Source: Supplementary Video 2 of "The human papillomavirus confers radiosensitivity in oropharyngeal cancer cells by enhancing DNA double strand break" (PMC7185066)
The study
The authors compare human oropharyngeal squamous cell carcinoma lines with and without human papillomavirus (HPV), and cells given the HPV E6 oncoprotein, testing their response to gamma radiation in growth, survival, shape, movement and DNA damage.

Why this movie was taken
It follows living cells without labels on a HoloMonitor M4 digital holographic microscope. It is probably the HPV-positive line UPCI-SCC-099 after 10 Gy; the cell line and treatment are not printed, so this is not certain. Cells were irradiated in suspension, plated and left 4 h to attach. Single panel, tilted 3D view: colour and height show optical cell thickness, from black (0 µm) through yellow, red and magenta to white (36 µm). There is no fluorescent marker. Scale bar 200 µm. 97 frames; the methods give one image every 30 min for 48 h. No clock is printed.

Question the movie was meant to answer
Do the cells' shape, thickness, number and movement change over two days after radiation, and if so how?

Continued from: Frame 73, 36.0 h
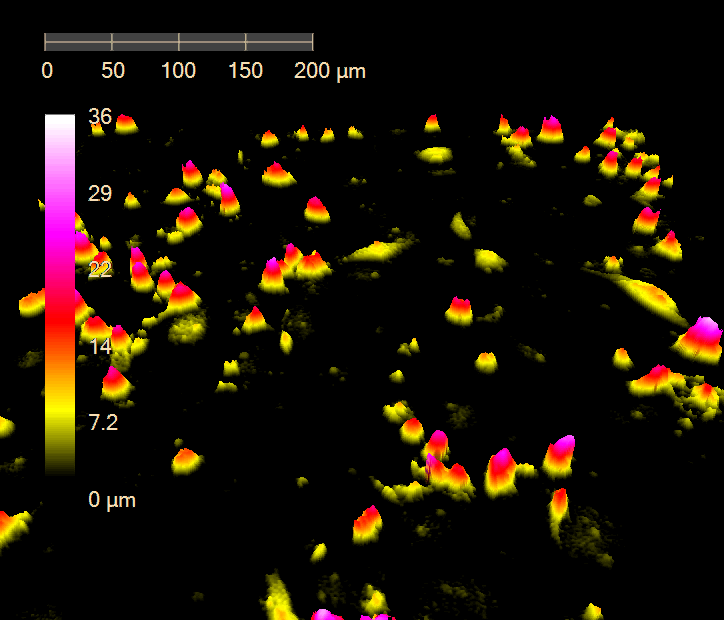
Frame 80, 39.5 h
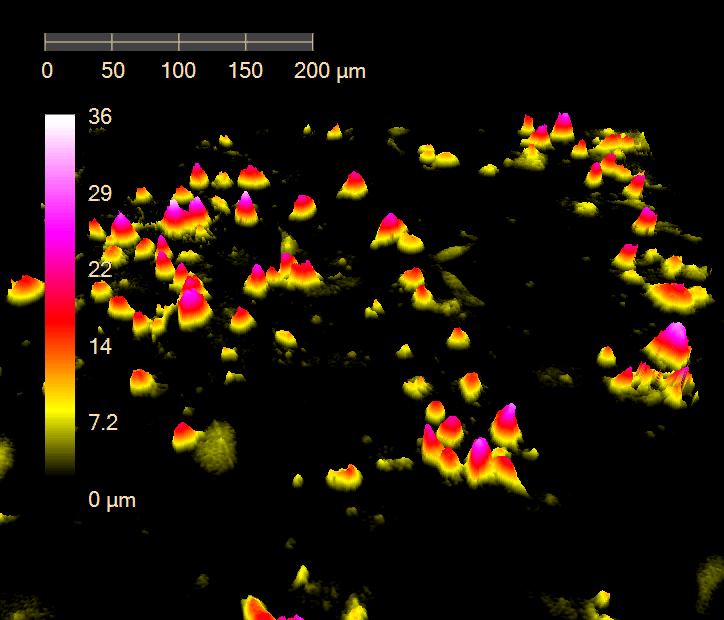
The carcinoma cells are still contractile and motile, and more flat cells are rounding up than dividing. At the field's side, the long spindle holds its shape to 38.5 h, touches a low neighbour at 39 h, then shortens by 39.5 h into an oval mound about twice as thick, probably by actomyosin contraction after its end adhesions release. Near the centre, the tailed cell slips between two tall domes by 37 h and stays, its tail still trailing.

Behind the centre, a low cell thickens into a dome by 36.5 h. A second, lower body lies against it at 37 h and is a separate dome by 37.5–38 h. An unequal division is possible, but a faint sheet lay beside the cell beforehand and may simply have rounded up. Another small, smooth body touches the dome from 39 h. Nearer, a thin, lumpy cell rounds up between 38.5 and 39 h. Mitotic entry or contraction would fit it.

The tall side dome remains undivided, favouring arrest. The ragged body beneath it persists in place, so departure past the edge is now less likely. Its straight-edged spikes are phase errors, so its height and outline cannot show whether it is dying.

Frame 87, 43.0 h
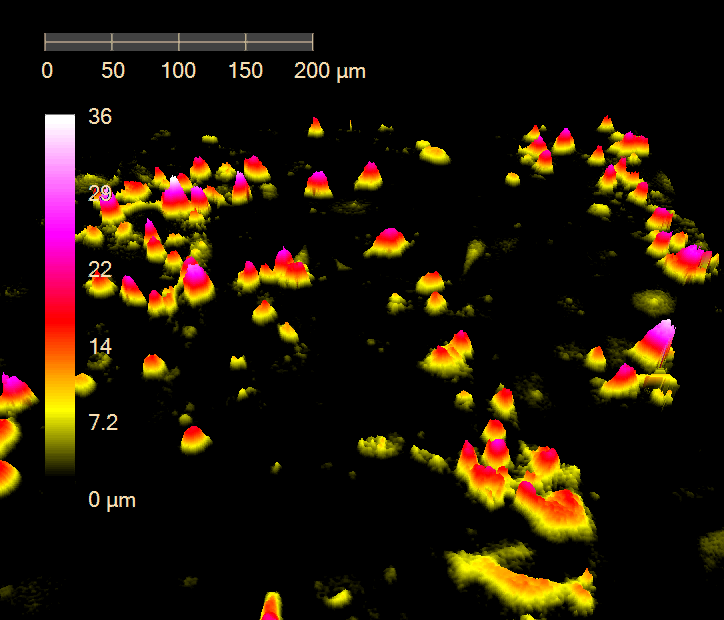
One flat carcinoma cell probably completes a rapid division, while older tall cells remain blocked or lose their shape. Toward the near edge, a broad sheet beside a persistent dome thickens from about 4 to 7 µm by 40 h and becomes two similar bodies by 40.5 h. By 41 h both are nearly undetectable, fitting cytokinesis followed by flattening of the daughters; two overlapping cells briefly contracting is possible. Rounding looks shallow, so this is weaker evidence than the splits near 29–30 h, although a lowered phase baseline would make any cell look flatter.

In the central cluster, a low, lumpy skirt appears beside one tall dome at 41 h and spreads around the others by 42.5 h. By 43 h the tall and tailed cells there give way to a broad body about 14–16 µm thick. Respreading, merging outlines or blebbing would fit. A large sheet also enters from outside.

The tall side dome still has not divided. The ragged body beneath it resolves into separate mounds, one smooth by 43 h, so at least part of it was probably a living cell with a poorly measured outline.

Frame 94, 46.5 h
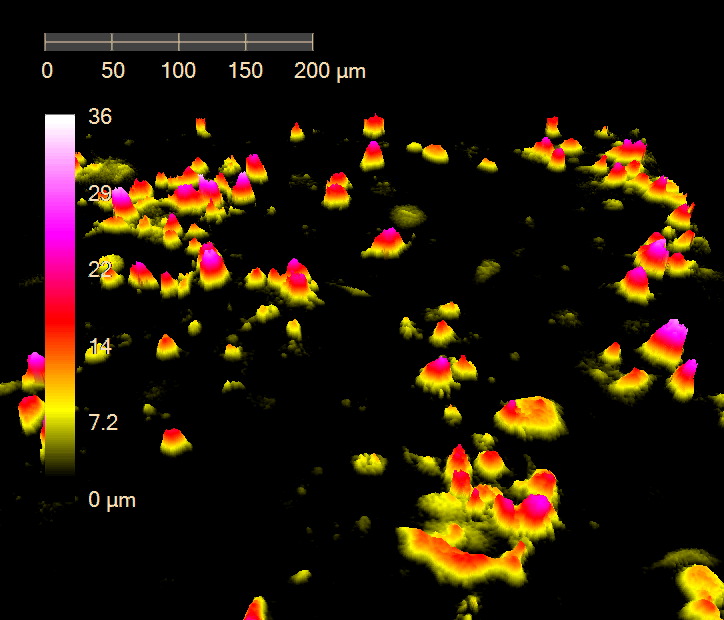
A flat carcinoma cell completes the clearest division so far, so cells in this population can still finish mitosis about two days in. It lies as a low, lumpy sheet between the central cluster and the large near-edge sheet at 44 h, then is a smooth dome about 12–14 µm high from 44.5 to 45.5 h. By 46 h two lower bodies replace it, and by 46.5 h both have flattened. This order fits mitotic rounding, cytokinesis and daughter respreading. Rounding lasts about 1–1.5 h, with no obvious long delay; it does not show whether chromosomes segregated intact.

Other cells round up without that outcome. Toward the field's side, a broad disc with a central bump becomes a dome by 44 h, exceeds 20 µm and stays undivided to 46.5 h, fitting slow mitosis or contraction. Near the cluster, a faint sheet around a narrow tall cell probably thickens abruptly at 46.5 h, giving a broad body.

The cluster's broad body regains two joined peaks from 43.5 h, so blebbing death is now less likely there than cells contracting together. The tall side dome remains undivided.

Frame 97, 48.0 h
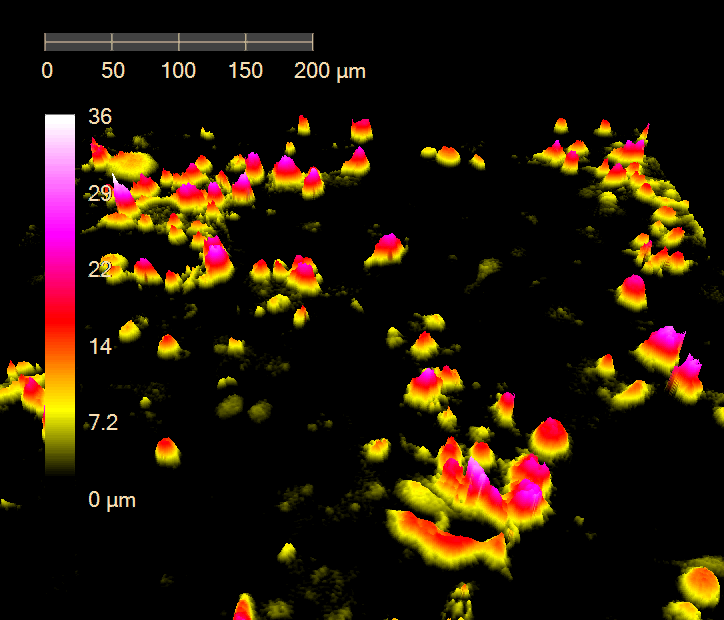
The carcinoma cells end two days divided between those completing mitosis and those rounding without visible division. The broad body near the cluster was partly a neighbour's outline: the narrow tall cell comes away by 47 h as the flat cell draws in, becoming a smooth dome about 14–18 µm high by 47.5–48 h. Mitotic rounding is likely, but the film stops before any daughters could appear.

Farther back, a low oval is replaced by two similar bodies at 47 h, both nearly undetectable by 47.5 h. In the centre, a flat cell firms into an oval at 47.5 h and lies as two equal low bodies at 48 h. Both fit rapid, shallow division, though overlapping cells separating is possible.

Along the far side, a tall cell gives way to low, ragged mounds by 47.5 h, from respreading, death or phase error. The tall side dome never divides, fitting arrest. The cluster's abrupt 30 µm peak is probably crowding plus phase error. If irradiated, these cells responded unevenly.

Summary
Carcinoma cells balance integrin adhesion and actin-driven spreading against actomyosin contraction, while DNA-damage checkpoints decide whether they enter mitosis. At 0 h most were compact domes, about 7–14 µm thick. By 8.5 h many had flattened into ovals, sheets and spindles of about 3–8 µm, crawling and exchanging neighbours; visible cover rose from 24% to about 40% of the field by 13 h. Cells repeatedly stretched and contracted, and a rounded minority reached 14–20 µm or more. Around 19.5–20 h nearly all flat cells faded together while domes remained about 2 µm lower. A baseline shift of that size would hide them, because nothing thinner than about 2.7 µm is displayed, so mass death is unlikely. From 28.5 h a few probable divisions appeared, two at 28.5–30 h and the clearest at 44–46.5 h, when a flat cell rounded, was replaced by two bodies and its apparent daughters flattened. Others rounded without visible division; one stayed tall from about 32 to 48 h. Several apparent deaths proved doubtful; one near-edge dome that turned ragged at 15 h may have died. By 48 h many tall cells lay in clusters.

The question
Partly. Shape and thickness clearly change: domes at 0 h become flat cells by 8.5 h, flat and tall states coexist at 15.5 h, and tall cells dominate what is detected at 36 and 48 h. Peaks above 14 µm rise from about 26 at 20.5 h to 50 at 36 h and 76 at 48 h, although baseline changes and incoming cells may contribute. Movement continues, seen in tail withdrawal, separating pairs and converging domes, but its speed was not measured. Total cell number cannot be judged: flat cells drop out of detection near 20 h, cells cross the field edges, and divisions and deaths are few or ambiguous. The paper's other film, whose line and dose are not printed, shows no such dropout; its cells spread over more of the field for most of the two days. The movie cannot attribute any change to radiation, because treatment and line are unconfirmed, early spreading follows plating, and no confirmed unirradiated control is available.

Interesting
1. Some cells stay tall for many hours while others divide nearby. This could reflect G2 or mitotic arrest, weak adhesion or contraction without mitosis; HPV-positive head and neck cancer lines are known for a long radiation-induced G2 arrest [PMC8329549]. I am confident of the persistence for the side dome, but not of the cause. Live H2B and a FUCCI cell-cycle reporter, with phospho-histone H3 staining at the end, would separate these.

2. Several apparent divisions near 40 and 47 h involve little rounding before two low bodies appear. Strong adhesion may limit rounding, overlapping cells may simply separate, or a lowered phase baseline may make rounding look shallow. Confidence is low, since images are 30 min apart. Imaging DNA and membrane every 2–5 min would tell, and would reveal bridges or micronuclei.

3. Tall cells are spaced nearly at random at 20.5 h, but at 36 and 48 h lie at about 0.6–0.7 of the spacing expected for their number. Clustering does not increase further from 36 to 48 h; there are simply more tall cells. Contractile cells may pull together because cadherin adhesion outcompetes substrate adhesion, or neighbours may round up together. Confidence is moderate for the clustering and low for the mechanism, because the tilted view makes spacing approximate, phase errors exaggerate crowded peaks and flat neighbours may be hidden. Confocal membrane imaging, E-cadherin blocking and myosin II inhibition, with and without irradiation, would test it.

